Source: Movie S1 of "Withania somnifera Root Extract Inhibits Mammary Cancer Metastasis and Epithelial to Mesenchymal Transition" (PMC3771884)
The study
The authors test what a Withania somnifera root extract, standardized to its component Withaferin A, does to the motility of breast cancer cells and to epithelial-to-mesenchymal transition (EMT) in human mammary epithelial cells, in culture and in mice.

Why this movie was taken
It is the TGF-beta condition without extract, for comparison with a companion movie in which extract is added. MCF10A human mammary epithelial cells were grown on agarose for 3-5 days to form spheroids, embedded in Matrigel between coverslips, and treated with TGF-beta, the stimulus used in the study to induce EMT. Single panel, greyscale transmitted-light view; no fluorescent marker is described for this assay. Imaged live with a 20X objective (NA 0.75) on a spinning disk microscope, one frame every 20 min. The printed clock (hours:minutes:seconds) runs from 0 to 24 h 40 min. No scale bar is given. The legend does not say whether the ethanol vehicle was added.

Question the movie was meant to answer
How do the spheroid and its cells behave in the surrounding Matrigel over about a day with TGF-beta?

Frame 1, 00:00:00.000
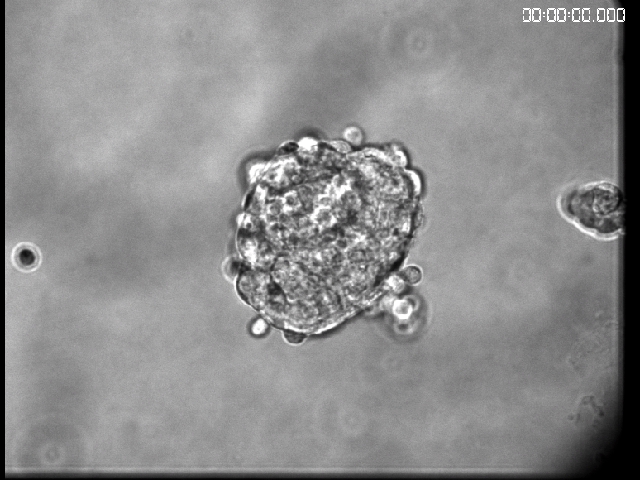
The MCF10A cells start as a compact epithelial cluster. Denied attachment on agarose, these non-tumorigenic mammary cells have adhered to one another instead, and in this line E-cadherin junctions coupled to cortical actin are known to hold such aggregates together. The spheroid now sits in Matrigel, a laminin- and collagen IV-rich gel resembling basement membrane, which its outer cells can grip through integrins. TGF-beta is known to act through Smad signalling to induce Snail- and Zeb-family repressors, weakening E-cadherin adhesion and favouring vimentin, matrix proteases and motility, usually over many hours to days. The experiment asks whether cells stay in the cluster or leave it and invade the gel.

At time zero cohesion dominates: the spheroid has a smooth, sharply bounded margin, with cells packed too densely to resolve individually, and no protrusions or strands enter the gel. Several rounded cells cling to its surface; they are probably loosely incorporated or dying cells left from aggregation rather than early emigrants, since none is elongated. A lone round cell or body and part of a second, smaller cluster lie apart in the matrix. Transmitted light shows shape only, so junctional and EMT-marker states remain unseen.

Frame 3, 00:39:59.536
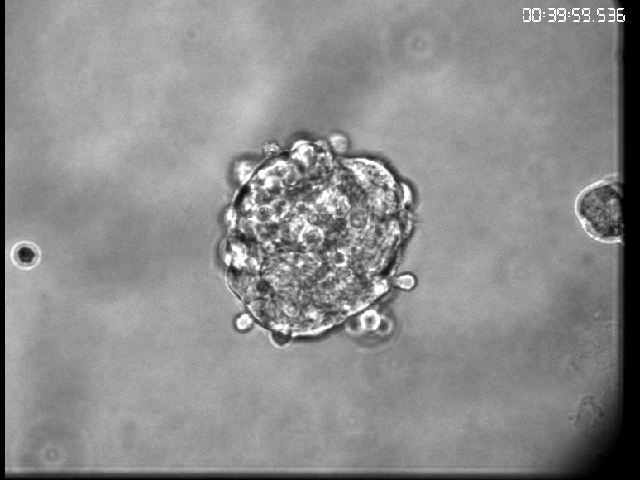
Cohesion still dominates, and both clusters are rounding up rather than sending cells outward. The main spheroid draws in its angular upper shoulder and becomes more nearly circular, while the smaller cluster loses its tapered end and rounds too. Cortical actomyosin tension acting through intact cell-cell junctions would probably do this, although relaxation or settling after embedding could contribute. The spheroid also shifts slightly as a whole while the lone round body barely moves, so stage drift alone does not explain it; the cluster may be moving in incompletely set or yielding gel.

The surface is more active than the bulk. A knob of rounded cells becomes more distinct on the upper margin, and a loose group slides along the lower flank. One attached body changes from round and grainy to a small bulb on a short neck, perhaps a bleb or a loosely tethered cell. None elongates into the matrix, so there is no visible invasion, as expected this early for a transcription-dependent TGF-beta response.

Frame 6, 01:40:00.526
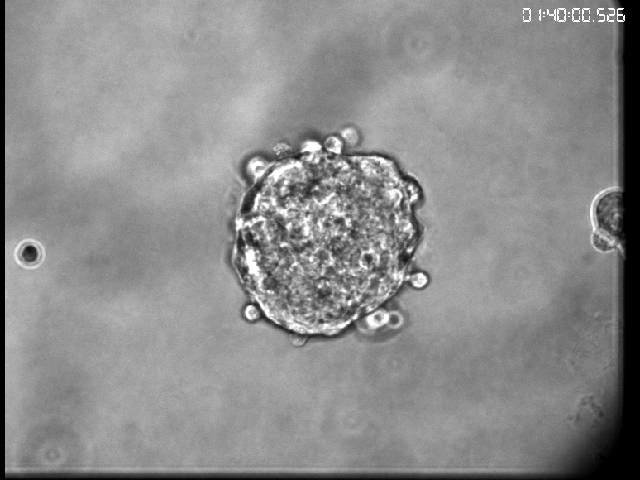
The main spheroid is still consolidating, not invading, but its outer layer is becoming uneven. The upper knob sinks into the main mass, leaving separate rounded cells above a flatter boundary. Individual outlines inside also become harder to see. Neighbours spreading over one another and tightening their contacts would explain both, although a slight roll or focus change could also hide cell outlines. Meanwhile the flank facing the smaller cluster goes from smooth to lobed, so surface cells there are probably blebbing, rearranging or testing the gel. Faint wisps along the opposite flank are too indistinct to call protrusions.

The necked body stays attached for the whole hour. Since single blebs usually retract within minutes, a tethered cell or fragment now seems likelier than a bleb. The smaller cluster gains a rounded body on its lower side, by rearrangement or by rotating it into view. Both clusters drift further than the lone body, and no elongated cell has left the spheroid.

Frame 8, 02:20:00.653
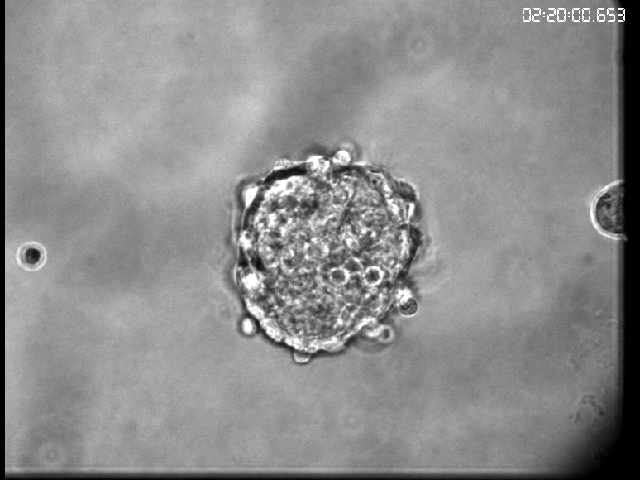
The spheroid's surface cells now appear to be engaging the gel while the bulk stays cohesive. On the upper shoulder away from the smaller cluster, a round attached cell becomes wedge-shaped and a grainy body flattens against the margin. A thin outer layer now stands apart from the inner mass there. Surface cells are probably spreading through integrin contacts with laminin and collagen, though a slight roll could also change these outlines. The opposite flank grows more angular.

Faint curved streaks now fan into the matrix from that flank, clearer than the earlier wisps. They could be thin protrusions out of focus or gel strained by cell traction; neither can be confirmed. MCF10A cells can grip Matrigel without EMT, so this does not show a TGF-beta response.

The necked body turns dark and grainy, perhaps a dying cell. The smaller cluster's rounded body disappears from its edge, consistent with rotation, and the main spheroid keeps drifting while the lone body hardly moves. No cell has detached to invade.

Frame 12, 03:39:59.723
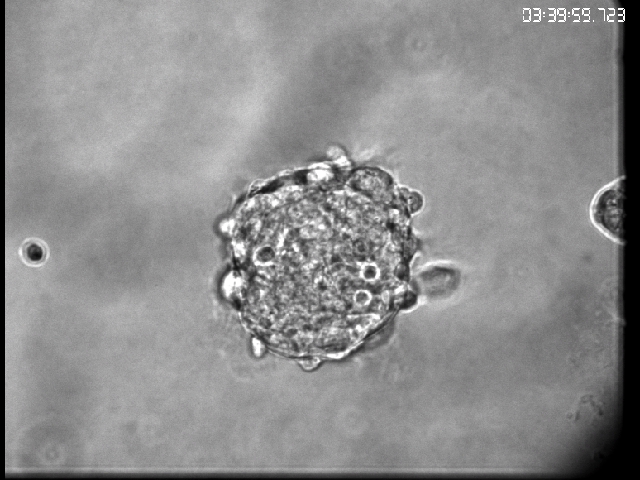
The spheroid now puts out its first clear cell-sized extension, while the rest stays cohesive. On the flank facing the smaller cluster, where faint streaks had fanned out, a grainy wedge thickens over about an hour into a blurred oval pointing into the gel. It is probably one cell, or a broad protrusion, pushing out by actin assembly and integrin grip. It lies out of focus, so whether it is still joined to the spheroid is unclear. Its appearance favours cell processes over strained gel as the source of those streaks.

Nearby, a grainy lobe swells from the upper shoulder, and a wisp extends from the knob of rounded cells. TGF-beta can alter actin through Rho-family signalling before junctions are reprogrammed, but growth factors and Matrigel could also prompt this, so it is not evidence of EMT.

The wedge-shaped cell on the far shoulder rounded up again, so my earlier reading of lasting spreading there was premature. The dark, formerly necked body is now flattened against the margin, making death less certain.

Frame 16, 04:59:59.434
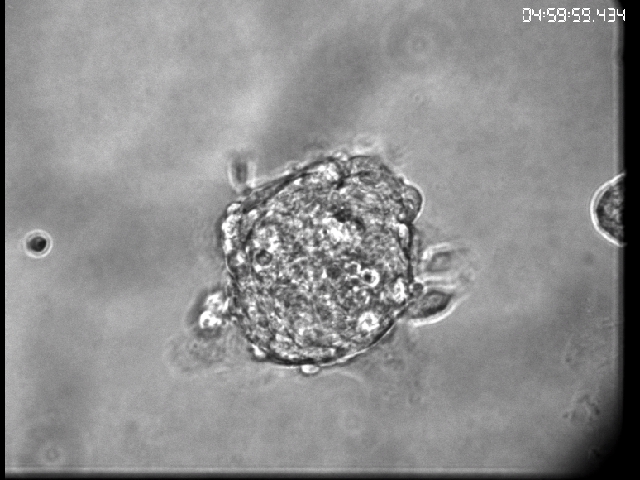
Individual cells are now pushing into the gel while the spheroid behind them stays cohesive. On the flank facing the smaller cluster, the blurred oval becomes a sharper, tapered, cell-sized body pointing outward, and a second emerges beside it from the streaked area. Their persistence and elongation favour actin-driven protrusion with integrin grip, and make a whole cell likelier than a broad protrusion for the first. Both bases lie against the spheroid, so detachment is not established.

The opposite flank behaves differently: a bright rounded cell juts outward within 20 minutes, stretches along the margin, then lies just outside as an irregular, lumpy mass. This could be bleb-driven escape or extrusion of a dying cell. A blurred body also appears off the nearby shoulder, its origin unclear.

Meanwhile, the upper knob flattens into the surface, so outward movement coexists with compaction. Early TGF-beta signalling could contribute, but five hours is short for full EMT, and Matrigel contact alone could prompt protrusion.

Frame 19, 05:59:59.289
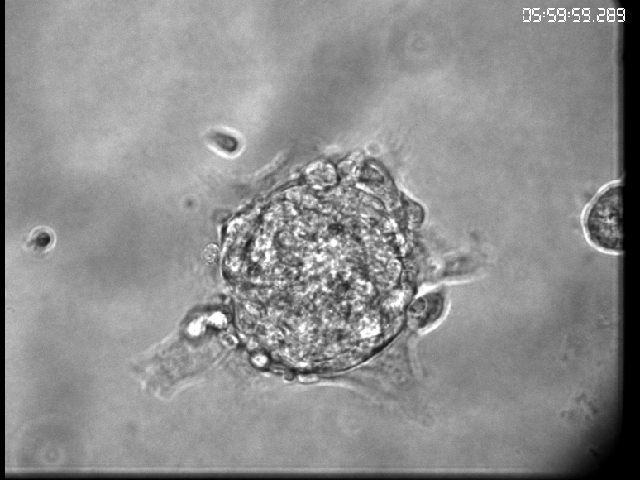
Outward movement now includes separation and broad spreading, while the spheroid core stays compact. The blurred body off the upper shoulder is clear of the margin within 20 minutes, then becomes an oval, tapered cell-sized body alone in the gel. It is the best candidate yet for an emigrant, although it may have come from above or below the focal plane.

Beyond the lower flank, faint grainy material lengthens steadily into a broad, splayed sheet, probably one or more cells spreading by actin-driven protrusion and integrin traction. Its flatness leaves open spreading along a coverslip rather than through gel. Thinner webs fan from the underside.

Facing the smaller cluster, one cell extends a slender process while its lower neighbour shortens and rounds against the spheroid, so the elongation I read as persistent was reversible. The bright mass on the lower flank breaks into small round bodies, perhaps blebs or fragments of a dying cell. Motility is increasing, but without the markers or an untreated control it cannot be assigned to EMT.

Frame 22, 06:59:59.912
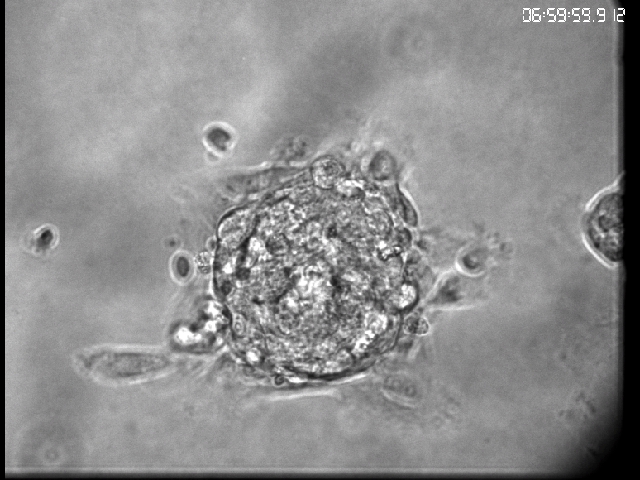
Cells at the spheroid's edge are shifting from broad spreading to polarized, elongated migration. Beyond the lower flank, the splayed sheet stays wide for 20 minutes, then narrows and swings into a long spindle with a lobed outer end and a thin tail toward the spheroid. This looks like one cell narrowing its adhesions to a leading front while actomyosin draws in its sides and rear. Whether the tail still holds a junction is unclear.

Facing the smaller cluster, the rounded lower cell re-extends within 20 minutes, leaving a small round body at the margin. Its upper neighbour ends with a rounded body farther out, on a tapered stalk. Another cell stretches along the upper shoulder.

The isolated candidate emigrant instead rounds up, gains a small bleb and barely advances, so separation has not yet brought sustained migration. An oval body newly appears beside the spheroid, origin uncertain. The smaller cluster becomes angular too, suggesting a shared response, though TGF-beta cannot be separated from Matrigel here.

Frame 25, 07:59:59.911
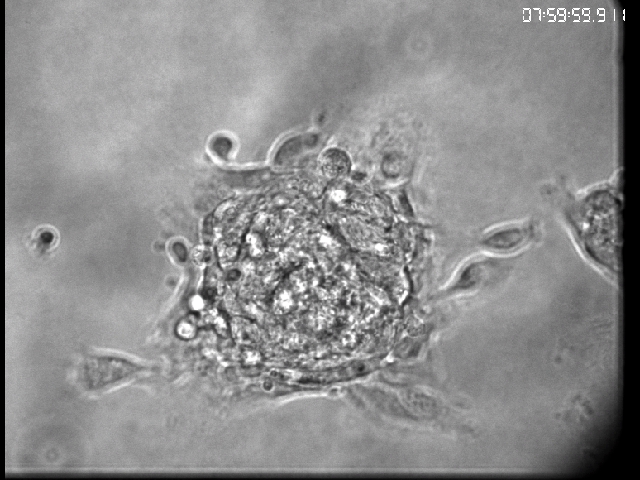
Cells are now leaving in file as well as singly, and the spheroid margin is loosening behind them. Facing the smaller cluster, the two neighbours stretch into tandem spindles and advance steadily, the leader with a lobed front and the follower trailing a thin tail toward the spheroid. This resembles chain migration, probably along matrix the leader has aligned or loosened, though contact between them is unclear. The smaller cluster grows a pointed edge toward them, perhaps guided by strained gel between the clusters.

Beyond the lower flank, the spindle shortens and fans out at its outer end but gains little ground: polarity without net migration. A grainy sheet under the spheroid lengthens into another tapered outgrowth. On the upper shoulder, a curved cell bulges out within 40 minutes, and the adjoining edge reaches the candidate emigrant, so its isolation was not lasting.

The spheroid becomes squarer and its edge less crisp, consistent with outward traction and surface spreading, while its core stays packed. EMT remains unproven.

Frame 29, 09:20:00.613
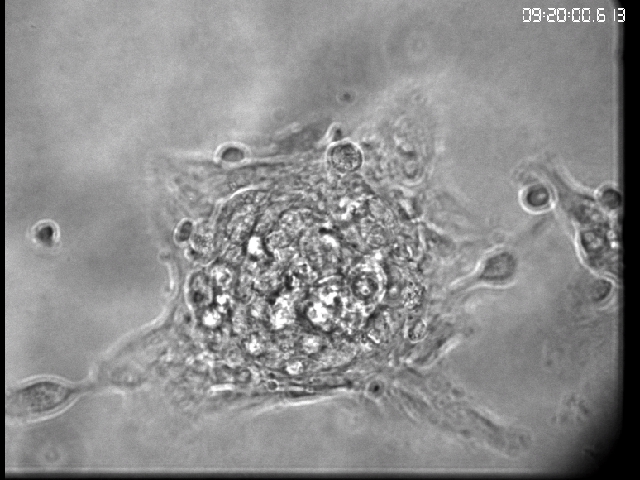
The spheroid is now shedding cells along several fronts, but each cell advances in bursts. Facing the smaller cluster, the leader outruns its follower, reaches that cluster within about 40 minutes, then rounds up beside it. Contact-triggered retraction or rounding before division could explain this; no division is seen. The follower gains little ground and turns blunt-fronted while keeping its tail toward the spheroid, so the pair was less coordinated than the chain migration I suggested.

Beyond the lower flank, the stalled cell spreads broadly, then surges outward in the last 20 minutes as a compact oval on a thin tail, so its polarity did lead to migration. A grainy sheet fills in behind it, while the underside outgrowth lengthens steadily.

Broad sheets also extend from both upper shoulders, probably by lamellipodial spreading. Rounded outlines and refractile bodies become clearer inside the spheroid, consistent with flattening as its edges are pulled outward, though cell death or a focus change could contribute. The smaller cluster spreads too, with round cells at its edge.

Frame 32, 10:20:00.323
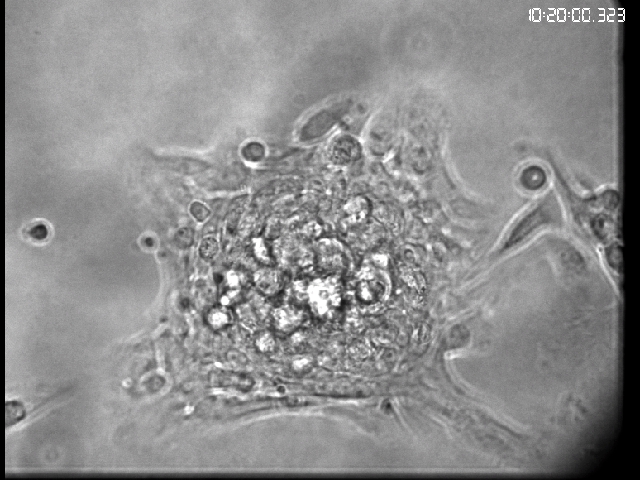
The spheroid now sends a cell out beyond its own attachments, while the rest of its margin spreads as a connected sheet. Beyond the lower flank, the migrating cell loses its visible link to the spheroid within 20 minutes and keeps going, with only a loose tail behind it. Rear release, probably by actomyosin contraction and adhesion turnover, would explain this, and it is the clearest detachment so far.

The follower sharpens into a spindle and travels the leader's route until it bridges to the smaller cluster. That partly revives path-following, although traction between the clusters could guide it equally well. The leader stays round for the whole hour without dividing, which makes mitosis less likely.

Between the outgrowths, the margin forms smooth concave arcs, as contractile edges do when strung between adhesions. A cell also bulges from the upper margin as a distinct oval. Refractile round bodies stand out more in the flattening core; some may be dying cells. EMT still cannot be read from shape.

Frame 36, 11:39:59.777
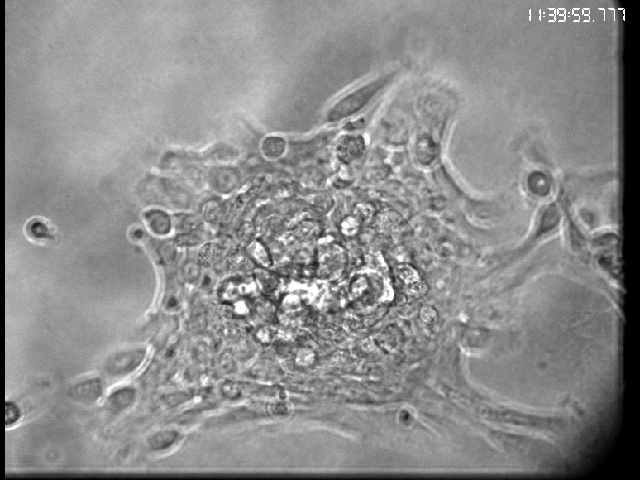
The spheroid is now spreading chiefly as a connected sheet, while the cell it released moves back and forth without clearly rejoining. Beyond the lower flank, the grainy detached cell elongates at the field edge, then by 11:00 has recoiled into a sphere near the sheet. Within 20 minutes that spot is empty and a rounded body sits at the field edge, back on the earlier path; by 11:40 it is dark, grainy and trailing a tail toward the sheet. It is probably the same cell alternating between adhesion and recoil, although 20-minute sampling leaves identity uncertain. The oval cells now lining that corner grow out of bodies already at the margin before the recoil, so they need not include it.

Both upper shoulders widen with individual cells resolved, as expected when a dense cluster thins outward. The cell on the upper margin stays oval for an hour, then stretches into a spindle within 20 minutes, showing abrupt polarization.

The follower shortens beside the smaller cluster, while its trailing strands keep the two clusters linked. The core's refractile bodies draw into a band, consistent with flattening or collecting debris. Mixed cohesion and motility fits partial EMT, but also ordinary epithelial spreading.

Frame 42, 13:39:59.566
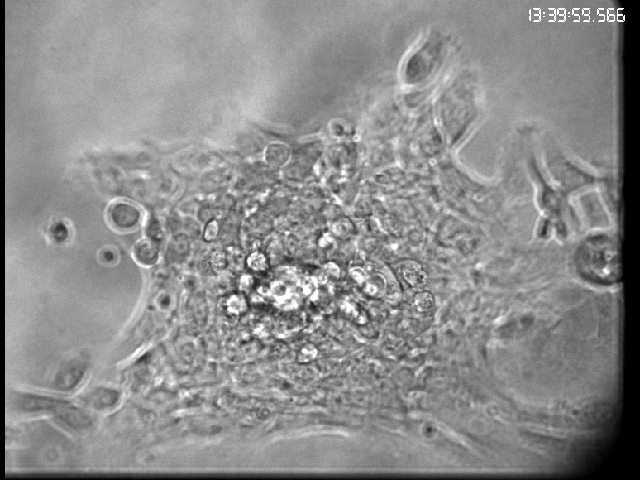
The spheroid keeps flattening into a connected sheet, and it now seems to pull on its surroundings. The lone body moves toward it by a little under one cell diameter, while a rounded mass of the smaller cluster enters view and edges in from the opposite side. Opposite motions rule out simple stage drift; actomyosin traction through the gel, or along the bridging cells, would probably cause both.

The spindle on the upper margin glides steadily along the sheet's edge to the tip of the shoulder, then becomes an oval there, still attached: guided migration without escape. At the lower corner, a grainy elongated cell, probably the earlier emigrant, comes in from the field edge and by 12:40 rounds up against the oval cells there, so its separation was reversible if identity holds. It re-extends within another 20 minutes, and strands then stretch to the field edge. Rounding is therefore often a pause between bursts. Likewise, the leader spreads again into a branched shape without obvious division.

The core's layered outlines fade and its refractile bodies contract into a smaller clump, as if living cells move outward and leave debris. A round cell juts from the far flank in the last 20 minutes; mitosis or detachment is possible.

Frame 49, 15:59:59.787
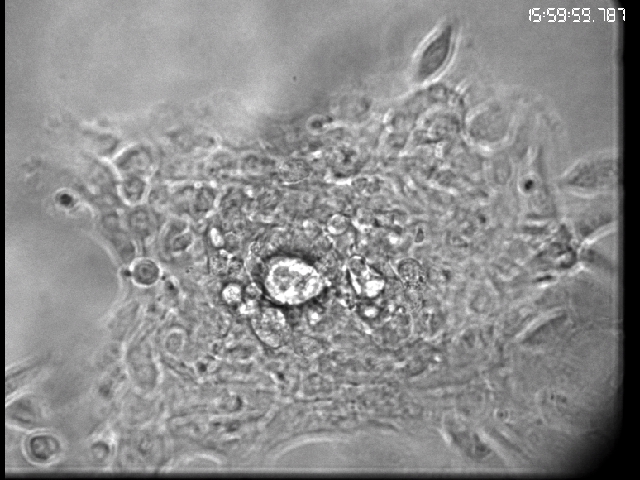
The sheet is now absorbing its neighbours, dividing at its edge and packing away its dead or dying core. On the side facing the smaller cluster, the rounded mass turns angular within an hour and flattens into a branched junction with the sheet, while the notch between them fills with cells. Fusion fits MCF10A cells that can still adhere, so any EMT is probably partial. Just above that junction, the former follower compacts into a small dark body and is carried into the shoulder; it is probably dying or tightly rounded.

The central refractile clump breaks into lobes, then over about an hour condenses into a smooth oval with a smaller one beside it. Living neighbours are probably compacting or enclosing debris; epithelial cells elsewhere can engulf dying neighbours, but engulfment is not resolved here.

On the far flank, the cell that had just rounded becomes two touching, smaller bodies at 14:20, and both flatten into the sheet by 14:40. This is the sequence of a mitosis, so cells still divide many hours into TGF-beta. A second round cell just below it stays round for over two hours, making ordinary mitosis less likely there. The advancing sheet reaches the lone body. The shoulder-tip cell sharpens into an outward-pointing spindle but gains little ground and still touches the sheet: polarity again precedes escape.

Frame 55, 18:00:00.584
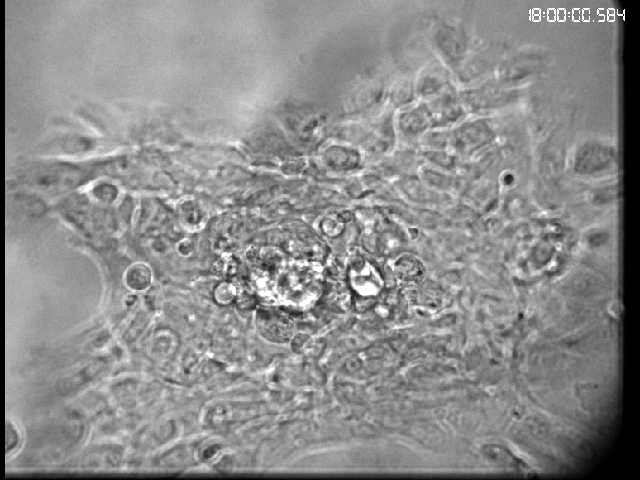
The sheet has now released a cell, so the shoulder-tip spindle's polarity did lead to escape. It keeps its outward point at first, then within 20 minutes sits beyond a clear gap as a rounded cell. It lingers at the field edge before leaving view. Losing its last contact, probably by rear contraction and adhesion turnover, would let it recoil into this shape. The sheet advances into the vacated shoulder with cells still adjoining, so single-cell escape and collective spreading coexist; EMT, if present, looks partial.

On the opposite side, the sheet reaches past the lone body and draws its upper edge into a long, straight cable, consistent with actomyosin tension between spread cells.

The central clump loses its smooth outline and becomes a ragged, dimmer mass, so the sealed packaging I suggested was not stable. Neighbours may be pulling debris apart. The branched junction cluster also rounds into a lobed, grainy clump, perhaps retracting or dying. The far-flank cell is still round after more than four hours, further weakening mitosis.

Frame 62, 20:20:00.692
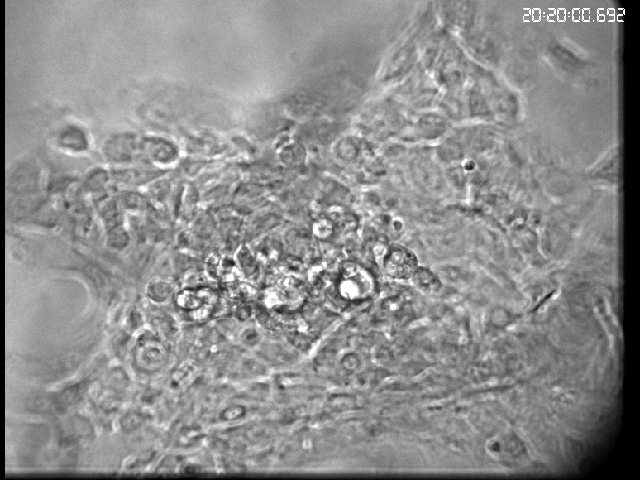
The sheet is now under strong tension and has released another cell. The upper shoulder facing the smaller cluster draws in from a broad lobe of cells to a taut triangular peak with straight edges, as contractile actin does when strung between anchored ends. As it narrows, a blurred body separates from its outer flank by about 19:20 and elongates alone in the gel. On the opposite shoulder, the splayed processes shorten and a teardrop cell stands out at the rim, still close to its neighbours.

The small dark body left by the former follower travels inward by about one and a half cell diameters while a bright body in the core barely shifts, so the shoulder's cells are moving or pulling inward relative to the core and stage drift cannot explain it. Long strands also align below the core.

The central refractile mass keeps breaking into smaller clumps, probably as neighbours disperse or engulf debris. The grainy junction clump fades into the sheet; reintegration, breakdown or focus loss could explain that. The far-flank cell, round for over six hours, drifts inward without dividing, so prolonged detachment or arrest is likelier than normal mitosis.

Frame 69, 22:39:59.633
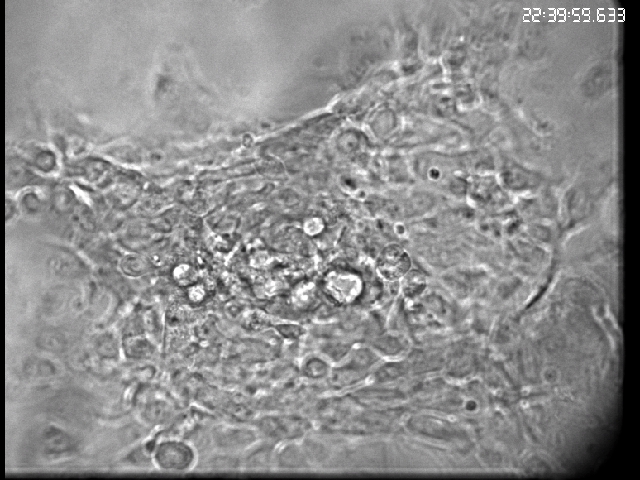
The sheet is still proliferating as it spreads. On the far flank, a cell still flattened at about 21:20 is a smooth sphere by 22:00 and two touching round daughters by 22:20, and both flatten back into the margin by 22:40. At the field edge beyond the farther shoulder, another large round cell also becomes two touching bodies at 22:20, although part of it lies out of view. Such quick rounding and respreading strengthens the case that the persistently round cell was not in normal mitosis. TGF-beta is known to repress MYC and proliferation genes in MCF10A cells (PMC11514872), so these cells either escaped that arrest or had already committed to divide.

Meanwhile, the deep notch between the upper shoulders becomes a shallow, taut arc. The triangular peak sinks as a cable-like edge lengthens toward the opposite shoulder, probably actomyosin tension combined with cells filling the gap. The dark compact body left by the follower moves further inward, by about one cell diameter, and one end of the refractile core resolves into two round bodies.

The released cell beyond the peak rounds and re-elongates without rejoining. Another blurred body appears above the notch, its origin uncertain. Collective spreading still dominates.

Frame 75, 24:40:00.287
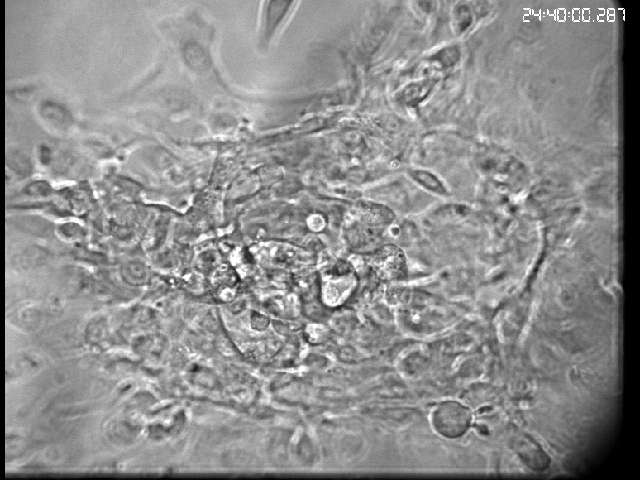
The sheet is now loosening into cords and gaps while its cells keep rounding and respreading. The shoulder facing the smaller cluster narrows over the last hour from a continuous margin to a string of cells pointing outward. Traction and weaker lateral contacts would probably do this, and a thin spindle comes to lie in a more open area behind it. The opposite shoulder also thins to a cord with an opening beside it. Above the notch, a blurred body becomes a spread cell with long processes, though sharper focus may exaggerate this. A pointed cell tip also enters from beyond the field.

Along the lower margin, a round cell becomes two touching round bodies by 23:00 and both respread within about 40 minutes, probably another division. Another rounds by 24:20, leaving short retraction fibres, but recording ends before any division.

Beside the core's refractile debris, grainy, vesicle-filled cells enlarge, consistent with debris uptake or degeneration.

Over a day with TGF-beta, the compact spheroid became a spreading, partly dispersing sheet. This fits partial EMT, but shape alone cannot prove it or assign it to TGF-beta.

